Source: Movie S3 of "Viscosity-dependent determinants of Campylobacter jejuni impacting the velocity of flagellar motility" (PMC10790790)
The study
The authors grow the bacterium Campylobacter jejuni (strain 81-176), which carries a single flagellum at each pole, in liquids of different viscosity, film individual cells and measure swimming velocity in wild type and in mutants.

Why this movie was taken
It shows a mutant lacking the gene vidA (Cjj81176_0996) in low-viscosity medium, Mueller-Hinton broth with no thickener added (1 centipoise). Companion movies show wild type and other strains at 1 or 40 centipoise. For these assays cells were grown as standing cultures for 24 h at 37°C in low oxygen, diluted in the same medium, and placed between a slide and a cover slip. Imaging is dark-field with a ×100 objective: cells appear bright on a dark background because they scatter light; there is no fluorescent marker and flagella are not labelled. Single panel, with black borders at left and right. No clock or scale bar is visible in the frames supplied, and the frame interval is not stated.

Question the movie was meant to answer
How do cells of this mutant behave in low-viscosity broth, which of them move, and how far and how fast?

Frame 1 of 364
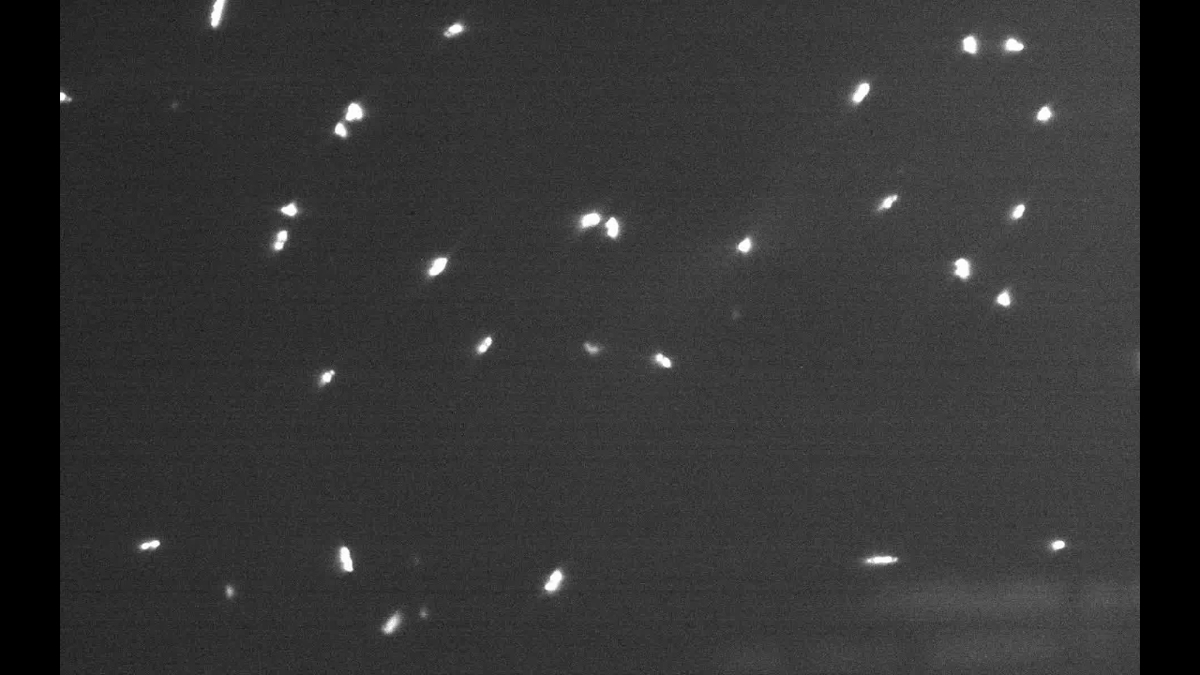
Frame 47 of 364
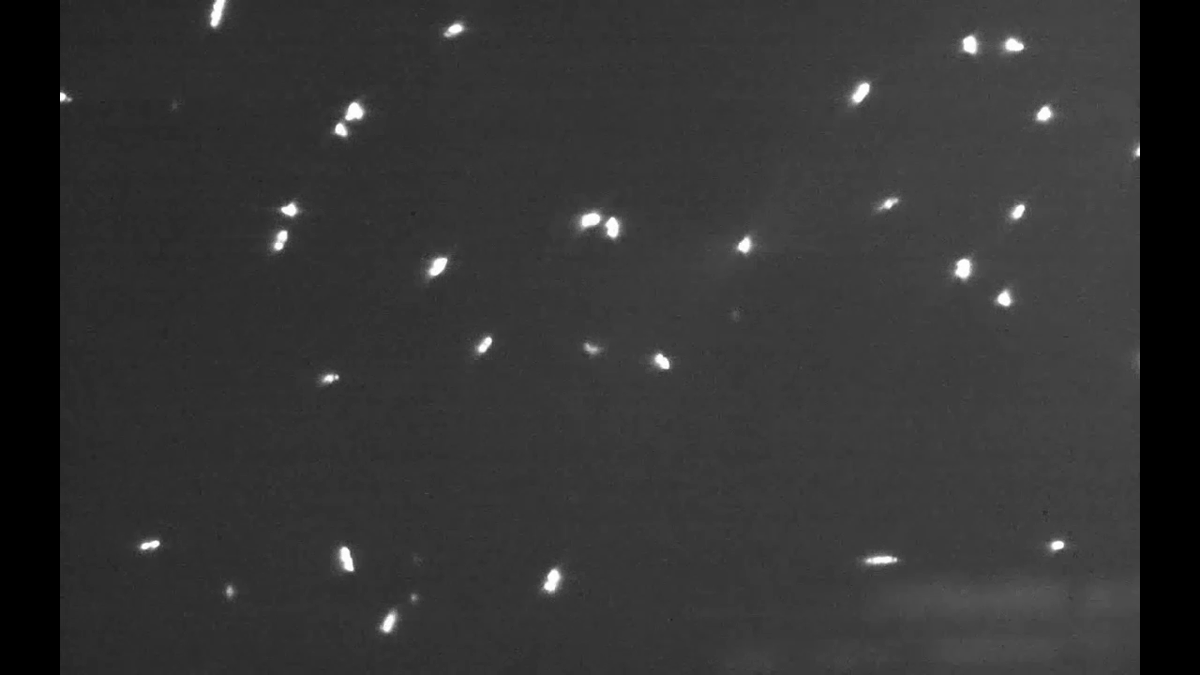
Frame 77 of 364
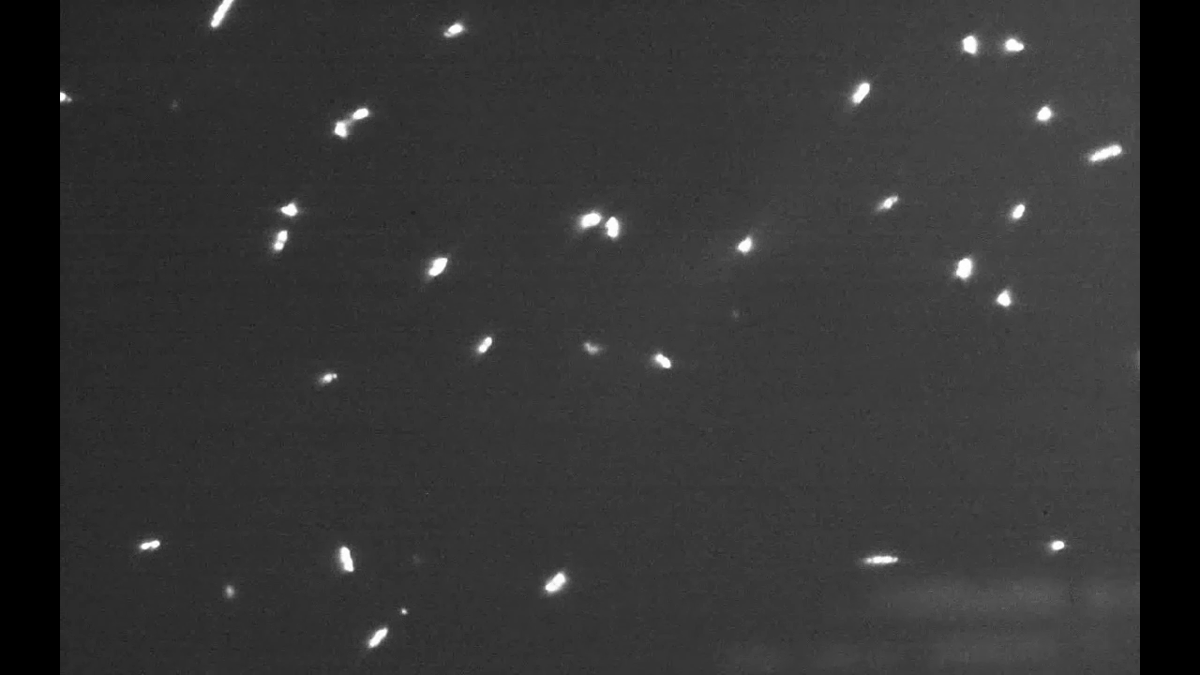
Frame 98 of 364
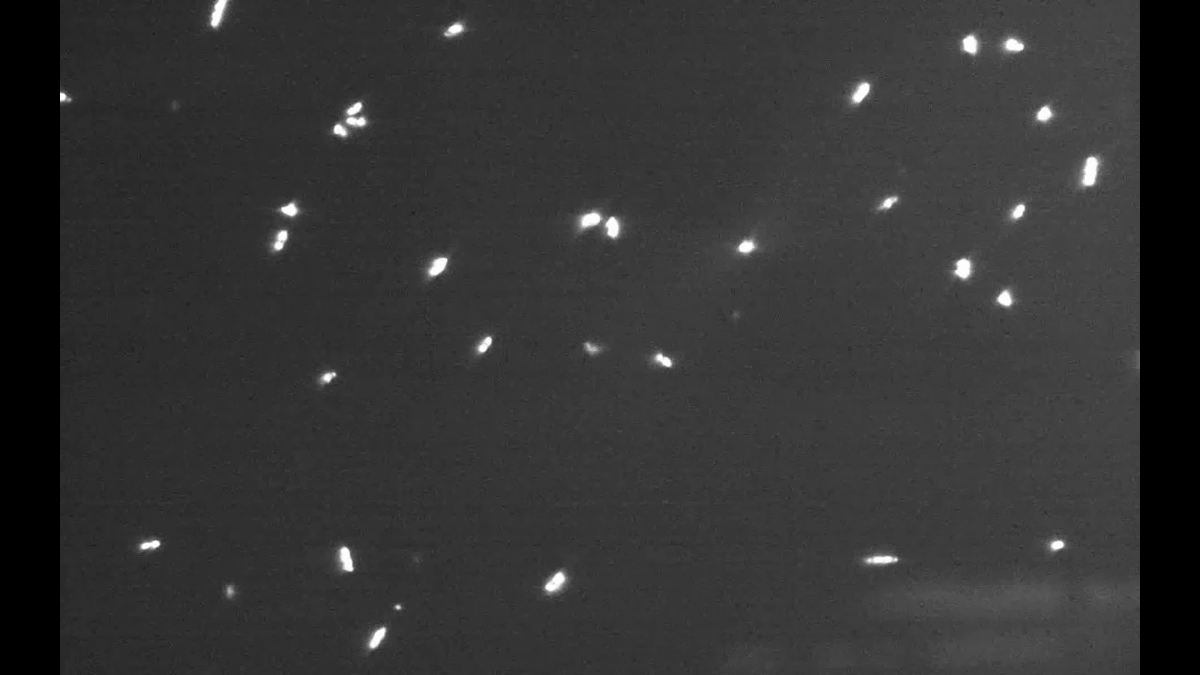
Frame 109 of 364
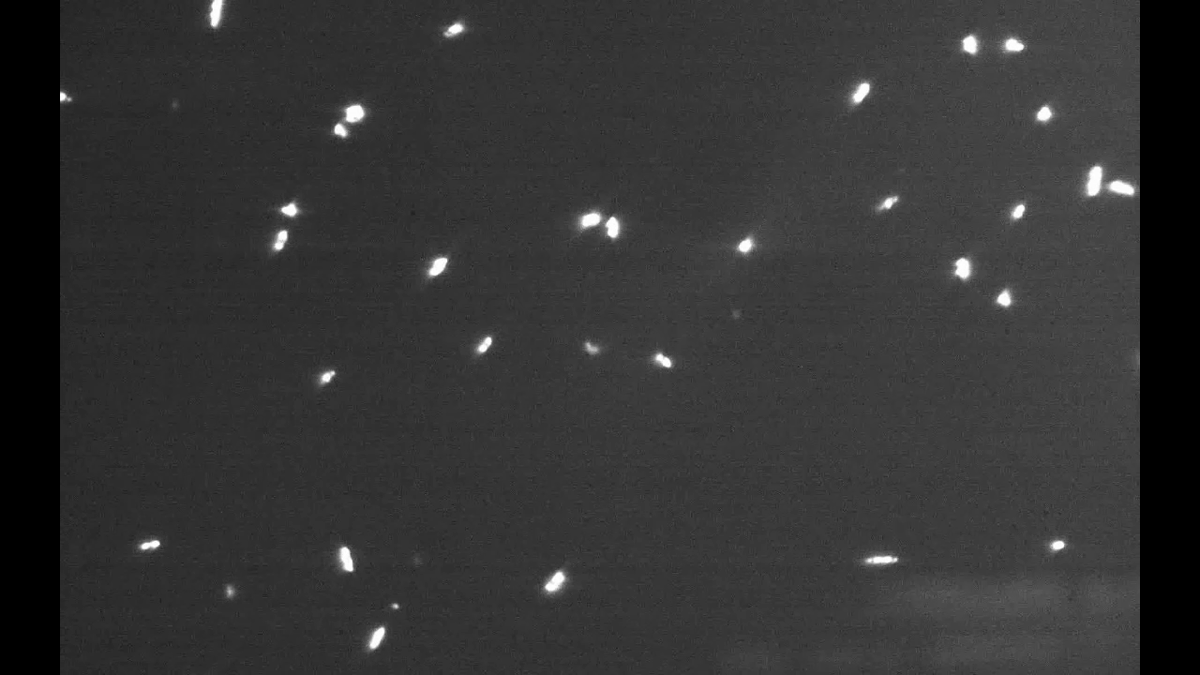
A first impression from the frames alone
The tethered rod switches between two preferred positions, with dwell times from long to brief. Seen: the rod's centre occupies an upper and a lower site about two thirds of a rod length apart. It is at the upper site for frames 1-52, the lower for about 73-135, upper at 146-156, lower at 166-177, upper at 181-187, lower at 193-198, upper at 208-218 and for most of 239-301 apart from a lower visit at 277-281. It is low again at 313-322 and 353-364. Intermediate positions appear at 63, 229 and 328-349. Several visits to the lower site also recover a similar diagonal angle, and most switches are quick. Inference: a simple elastic tether should give one broad cloud of positions, so two recurring sites suggest two discrete states. These could be two contacts with the glass, a stuck flagellum that wraps and unwraps or changes helical form, or brief motor turns that wind the tether. No frame shows the tether itself.

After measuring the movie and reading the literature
Tethered bacterium repeatedly pins and unpins its body
One Campylobacter cell held near the glass switches about ten times in a single movie between a tightly pinned position, where it pivots near its own middle, and a looser displaced position, most simply because a second contact with the glass sticks and lets go.

What could not be tested comes first: the cause. No label shows the tether or flagella, there is no motor-dead control, and this is one cell in one movie.

The observation holds. After removing duplicated frames, 244 distinct images remain. The rod near the bottom is low in 101, high in 107 and between in 36, with means about 17.5 px apart, some 0.7 rod length. It makes ten low visits (ten to twelve depending on thresholds), four of them missed in the sampled stills. Stuck neighbours hold to about 0.1-0.2 px, so drift and compression do not explain it.

The description needs correcting: these are not two equal sites. In five of six low visits long enough to measure, the rod turns about a point 1.5-2.5 px from its own centre, with scatter of at most 0.61 px, and it returns to the same place within about 2 px; the sixth is looser. In the high state the centre sweeps an arc. Pooled high images suggest a pivot near the lower pole, but only one of eight high visits shows this by itself, so I do not claim a pole pivot. The 'similar diagonal angle' holds for earlier visits; later ones tilt the other way.

A faint speck beyond the other end moves with the cell. It is sharp and steady in distance when the cell is low, nearer and blurred when high, with the same total light. Steps are also larger when high. Low is the restrained state, high the looser one.

My reading, inferred at about 60%, is that a loosely tethered cell repeatedly gains and loses a mid-body contact with the glass. A slack or sliding anchor is the main rival; flagellar wrapping or motor activity are less likely but open. The blur could be defocus or motion. A single loose rod, 19 images, was too little to show that the high state is passive, and its angle steps were smaller. Aligned averages reveal no filament, without a positive control. Dwells of 1 to 52 images are too few for a rate law.

None of four companion movies shows the switch, but three are crowded; one S7 rod settles once. The paper's text and Figures 1-4, 6 and 7 use such movies for velocity only. Reversible multi-tether adhesion (PMC5491521) and long-axis attachment of tethered cells (PMC6855561) are published, so this is one example of a known kind.

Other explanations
(1) Slack or sliding anchor along the body, or entanglement with a filament carrying the speck: about 17%. For: two positions about 0.7 rod length apart, no consistent high-state pivot. Against: the same tight low pivot returns.
(2) Flagellum wrapping/unwrapping or helical change: about 10%. For: C. jejuni wraps filaments (PMC7332011). Against: does not by itself predict a fixed mid-body pivot; no filament seen.
(3) Motor on/off or tether winding: about 8%. For: larger high-state motion, blurred speck. Against: no sustained rotation seen; defocus gives the same blur. The passive comparison failed for lack of data: one loose rod, 19 images, median step 3.3 px and 2.7 degrees; its angle step is smaller than the high state's 5.0 degrees, so a purely passive high state is not demonstrated.
(4) Drift, codec or tracking artefact: <2%; fixed rods are steady and jumps are visible.
Remaining ~3%: other.

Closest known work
Nearest: PMC5491521 (passages opened): bacteria on glass held by several reversibly binding tethers that detach and re-attach, giving shifted positions and aberrant position maps. Same: reversible contacts move an attached cell. Differs: displacements nanoscopic, cocci, no mid-body pinning.
PMC6855561 (passages opened): flagellum-tethered Pseudomonas stop rotating and become attached along the long axis. Same: tethered versus body-attached. Differs: antibody-coated glass, scored as progression.
PMC7332011 (passages opened): C. jejuni filament wrapping; no such switching in the passages read.
PMC12445086 and PMC5767216, passages opened: nothing closer.
Left as new: one example of repeated, roughly half-body-length pinning and release in C. jejuni.

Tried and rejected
Pole pivot in the high state: kept only as a pooled result after the per-visit test. Filament search by aligned averaging: none seen, no positive control. Search for repeats: recovers the index rod (BIC gain 173, separation 14.4 px); other hits were crowding, drift, merging or a clump. Right-hand loose rod could not be tracked. Dwell law: too few dwells. Seconds and micrometres not given: frame interval and scale unknown.

